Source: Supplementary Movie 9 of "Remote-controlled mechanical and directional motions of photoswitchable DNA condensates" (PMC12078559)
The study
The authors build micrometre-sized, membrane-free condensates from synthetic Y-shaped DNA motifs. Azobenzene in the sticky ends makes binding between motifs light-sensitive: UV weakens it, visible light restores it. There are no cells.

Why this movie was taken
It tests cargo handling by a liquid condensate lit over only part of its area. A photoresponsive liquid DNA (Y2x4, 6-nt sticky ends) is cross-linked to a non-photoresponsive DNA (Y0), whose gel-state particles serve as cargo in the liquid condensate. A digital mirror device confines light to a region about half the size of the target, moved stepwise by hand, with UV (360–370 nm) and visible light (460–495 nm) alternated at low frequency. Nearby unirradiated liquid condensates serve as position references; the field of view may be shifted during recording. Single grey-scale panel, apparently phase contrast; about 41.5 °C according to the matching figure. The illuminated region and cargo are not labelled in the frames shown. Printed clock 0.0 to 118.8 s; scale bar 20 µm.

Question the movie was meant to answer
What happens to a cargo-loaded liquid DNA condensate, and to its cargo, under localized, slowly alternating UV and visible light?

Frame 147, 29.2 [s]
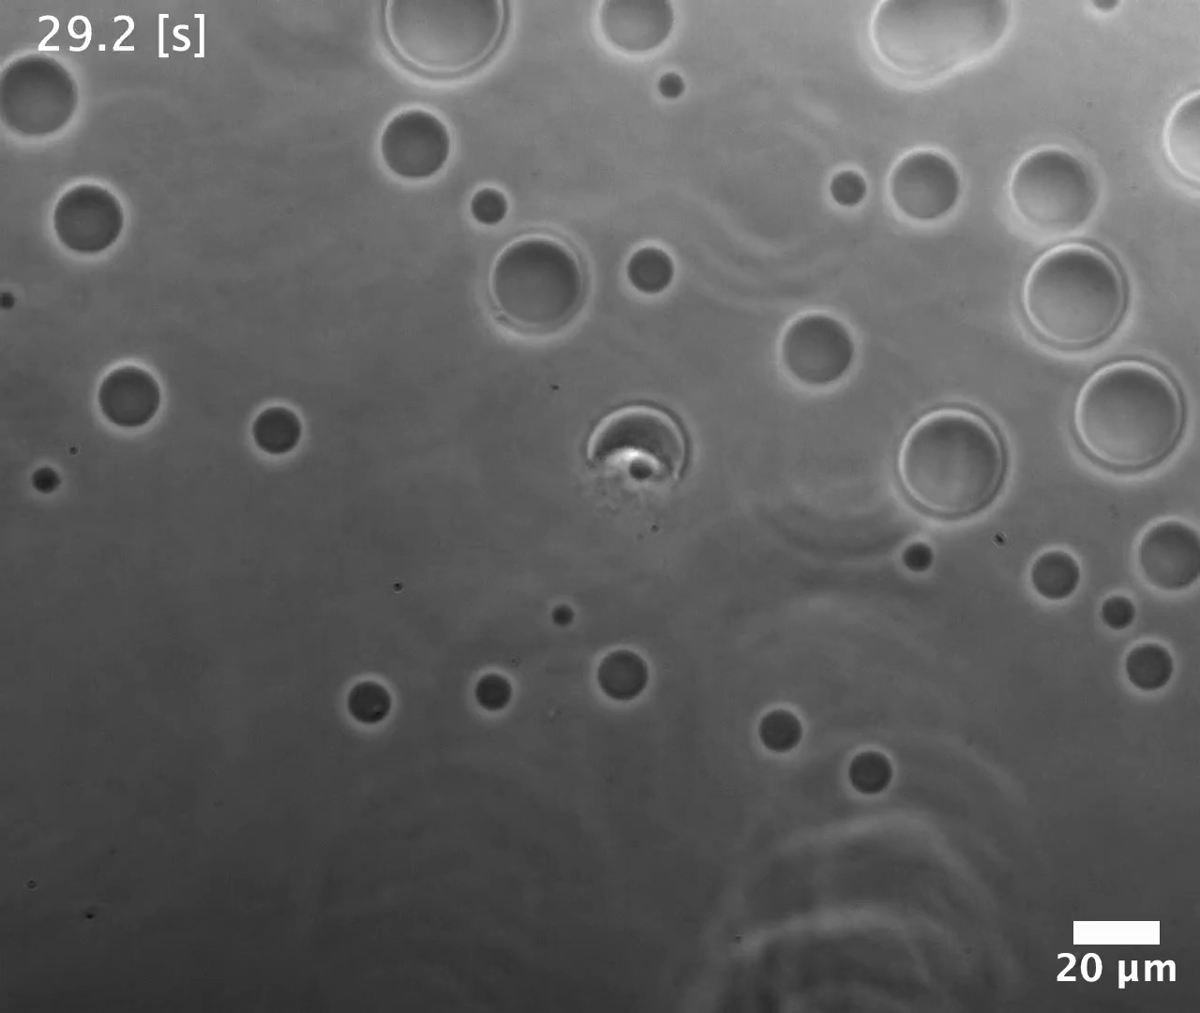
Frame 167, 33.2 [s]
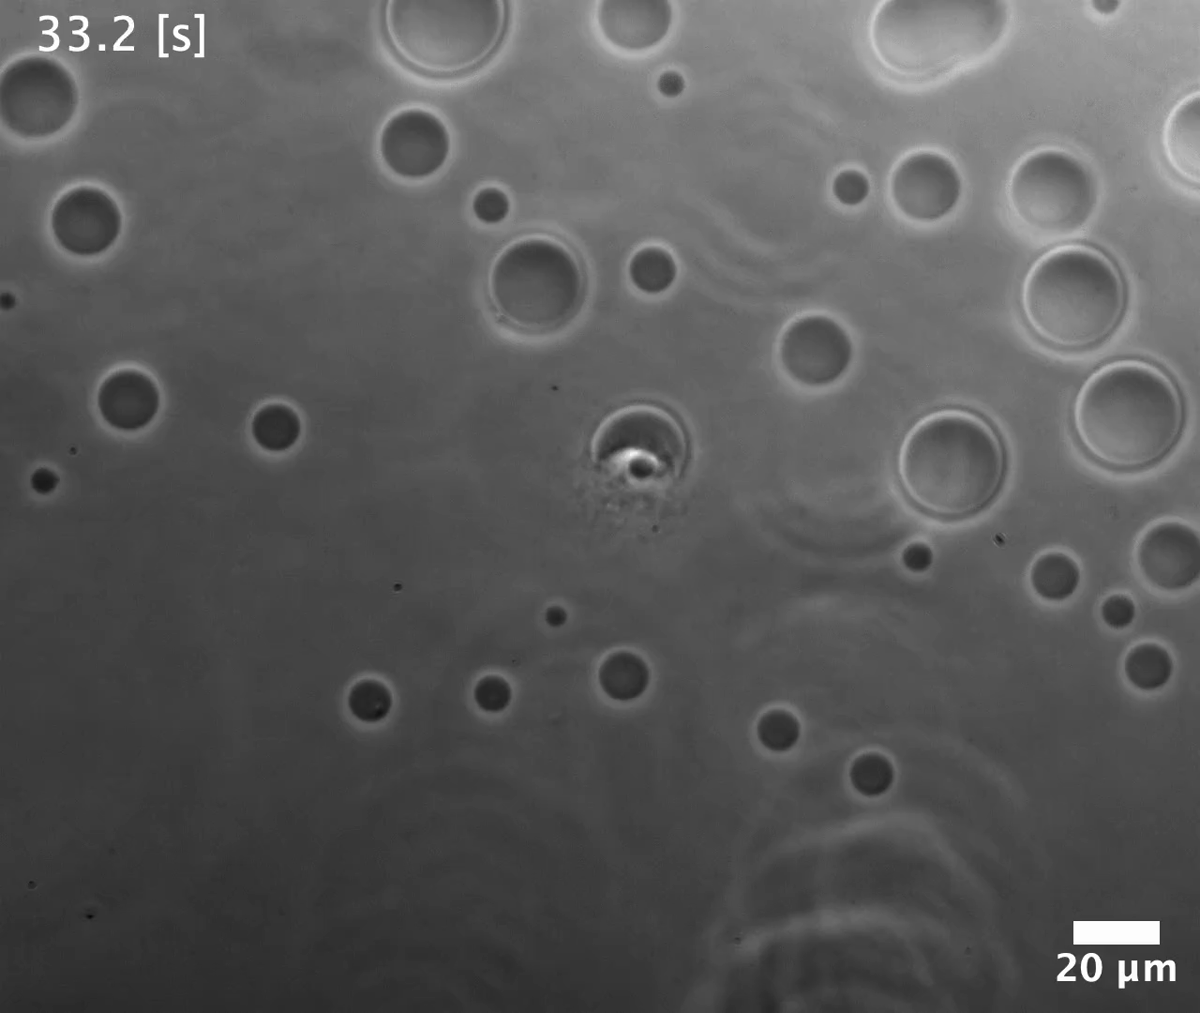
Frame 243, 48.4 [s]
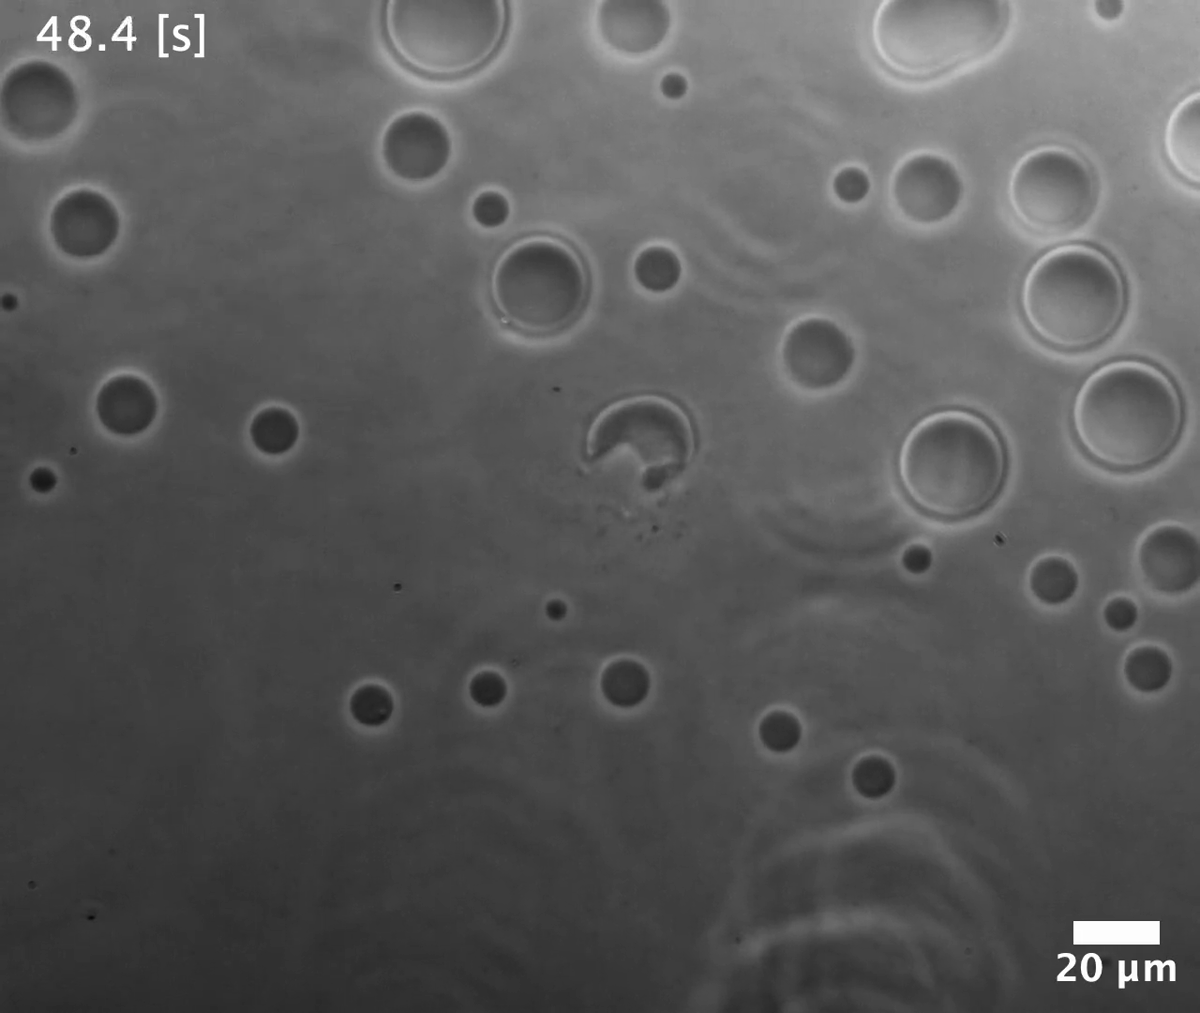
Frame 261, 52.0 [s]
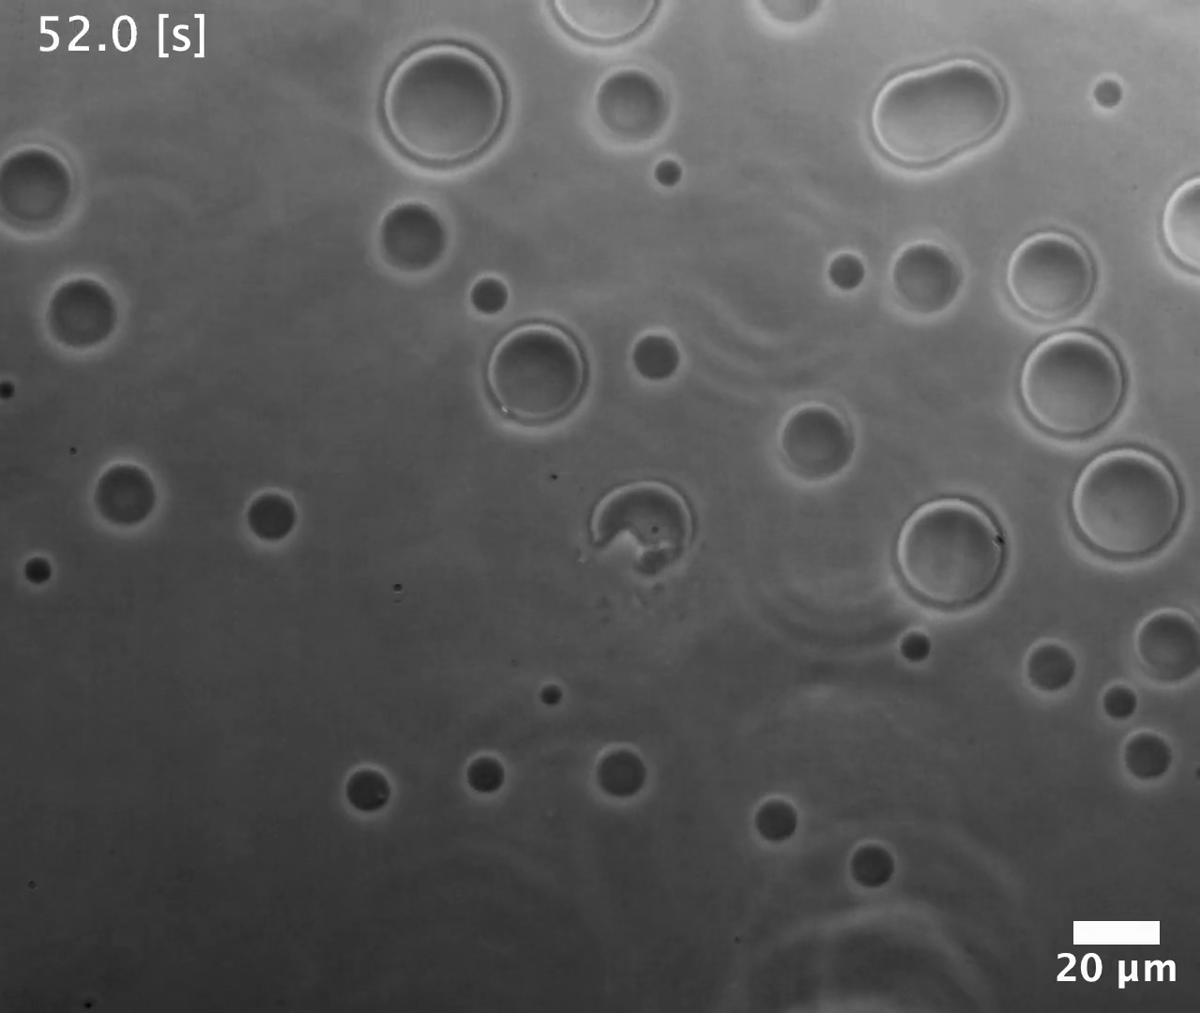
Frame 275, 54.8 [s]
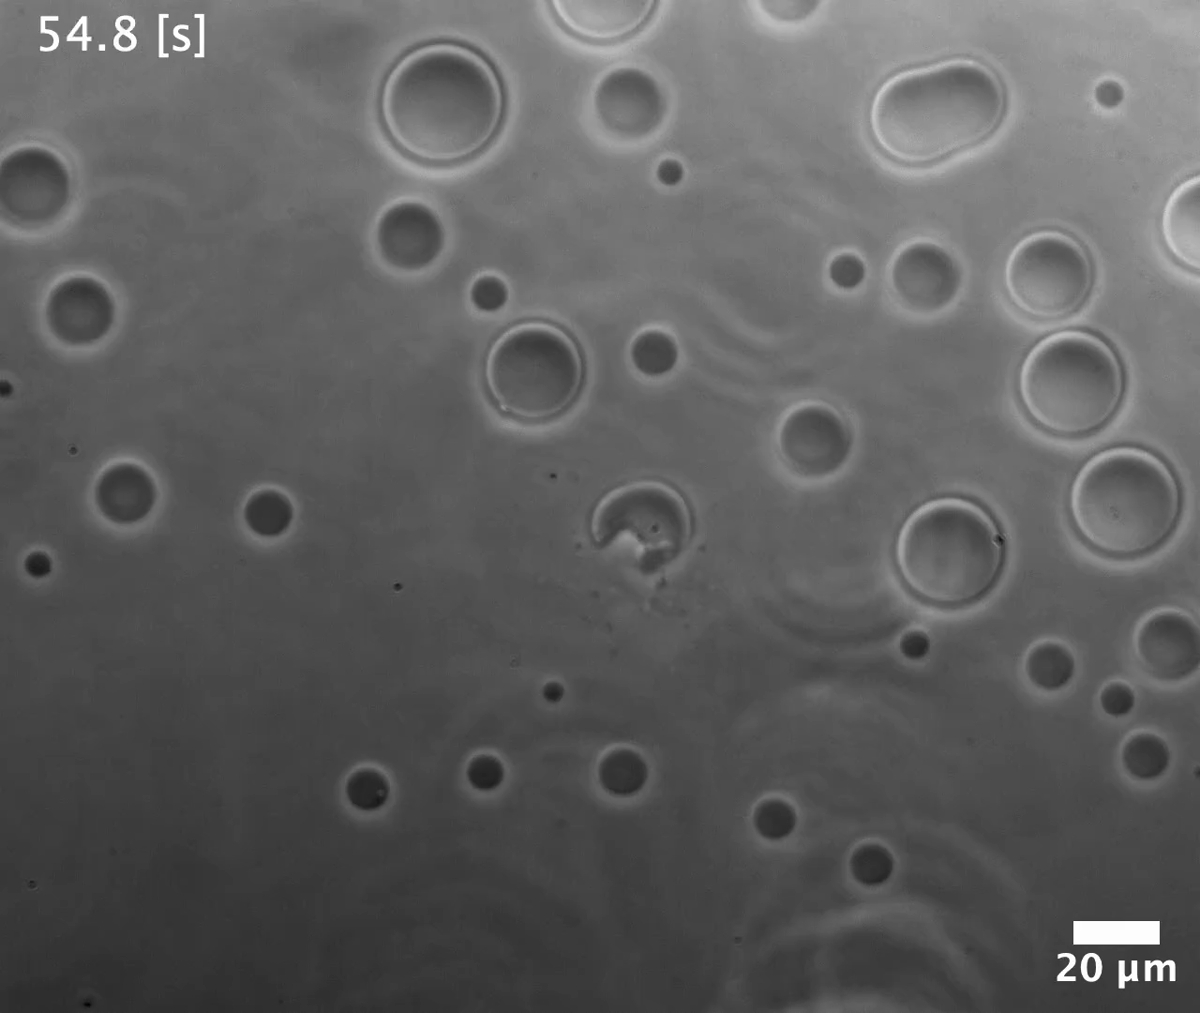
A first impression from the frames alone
A cloud of micrograins condenses behind the droplet after probable visible light and dissolves at the next UV round. Seen: fine grains are visible by about 28 s, about two seconds after the bright patch appears. They multiply to 33 s, thin out at 44-47 s, sharpen and multiply again by 61-67 s after the next patch, and largely vanish at 70-76 s. A weaker cycle follows at 87.6-95 s. Inference: dispersed motifs regain pairing and nucleate locally faster than they return to the parent droplet. Light would then write a transient supersaturated wake, and mass would be stranded at each stroke. The grains do not visibly rejoin the parent, so each cycle could be irreversible although the chemistry is reversible. The background does not mention this wake.

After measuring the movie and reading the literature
Visible light leaves a grainy DNA wake
After visible light falls on a DNA droplet partly dissolved by UV, a cloud of tiny grains forms beside it (one clear burst here and six in a cargo-free companion movie), and later UV usually thins or clears it; the paper pictures these grains and describes the underlying recondensation, but not, in the parts read, the wake itself.

Some tests were not possible: no channel identifies the grains, no lamp log exists, and nothing weighs what is lost. Cause is inferred throughout.

A liquid DNA droplet lit with UV over part of its area empties on that side. The first reader saw grains appear there after visible light.

The cloud is real, but in this movie a clear new burst follows only 1 of 4 visible-light groups. With the visible filter in but unlit there is no cloud; in the first frame after the bright patch, at 28.0 s, grains are there. Contrast rises from 22 to 45 (x0.001) by 38 s, while a neighbouring box stays near 9. A focus step occurs, but after onset. Later groups only sharpen the grains, give a weak cloud, or show nothing in a box the parent had left. UV clears most grains once (about 70-76 s), thins them once, and changes little once.

The stronger evidence is Movie 7, which has no cargo. The wake count is higher after 6 of 6 flash groups and lower after 5 of 5 UV glows, for example 54 to 442, then 88. Close views show none at 41 s and a fine texture across the emptied area at 45 s. One result goes the other way: the count rises from 78 to 168 before the last flash, and drifts up slightly in another unlit interval. I have not explained this. So 5 of 6 flash groups have no clear prior rise. Movies 8 and 10 also show grains, which seem to accumulate round the droplet; their events were not counted.

What is seen is a grain cloud timed to probable visible light in two movies, and present in four. Local recondensation of released motifs is the best reading, at about 85%. It fits cargo-free movies better than Y0 debris, and a cloud away from the rim better than torn fragments. Supersaturation, competition with return to the parent, and irreversible loss are untested; clearing by later UV argues against grains being permanent where light reaches.

It is not very new. The source, the only paper opened, reports bulk visible-light recondensation into small particles within a minute, none in the dark, nucleation then coalescence, motifs that miss the returning flow, and model loss terms. Its Figure 7 pictures the grains without naming them. In the passages read, the wake is not described or counted, and six searches found no other account. This is a light-localised case of a known behaviour.

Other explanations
Y0 gel debris: about 3%. Movies 7 and 8 are Y2x4 only (Fig. 7) and show more grains. A Y0 share in the Movie 9 grains is not excluded.
Focus change revealing fixed debris: about 2% for the onset here (grains precede the focus step; control flat). Not checked for the Movie 7 events, including the rise before the last flash.
Mechanical fragments torn from the parent: about 5%. Against: in Movie 7 a fine texture fills the emptied area, away from the rim, within about 2 s of the flash. For: rough edges and strands beside the tips in Movie 9.
Elapsed time (motifs rebinding without the flash): about 5%. For: the unexplained rise at 282-288 s in Movie 7 and slight drift at 186-198 s. Against: flat 96-120 s there, and the paper reports no recondensation in 5 h of dark (bulk, other motif and temperature).
Light-driven heating or gathering of existing particles: under 3%; none seen before.

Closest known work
Nearest paper opened: PMC12078559 (the source). Same: bulk Vis-induced nucleation into small particles, motifs failing to return, loss terms in the model, grains in the pictures. Left as new: only the timing of a local wake against localised light, and its partial erasure by UV, as measured here.
It is the only paper opened. Seen as search abstracts only, so not tests: PMC10907372 (temporal control of DNA nanostar condensation), PMC7083653 (photolithographic DNA hydrogel shaping), PMC10275875 (enzyme-driven popping motility of DNA droplets).
Six searches found no account of this wake, in open titles and abstracts only.

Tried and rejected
A first set of boxes was misplaced and showed no signal; discarded. The replacement follows the stage shift (about 89 px near 51 s) and detects the cloud seen by eye, but is nearly blind to the third and fourth groups because the parent had moved; their weak result is not proof of absence. A check returned nothing (wrong file pattern), rerun as a check. Counts in Movies 8 and 10 mix rim and texture with grains, so only pictures are used there. Parent and grain mass were not measured. 206 near-duplicate frame pairs limit timing to about 0.4 s. The Movie 7 rise before the last flash was not explained.

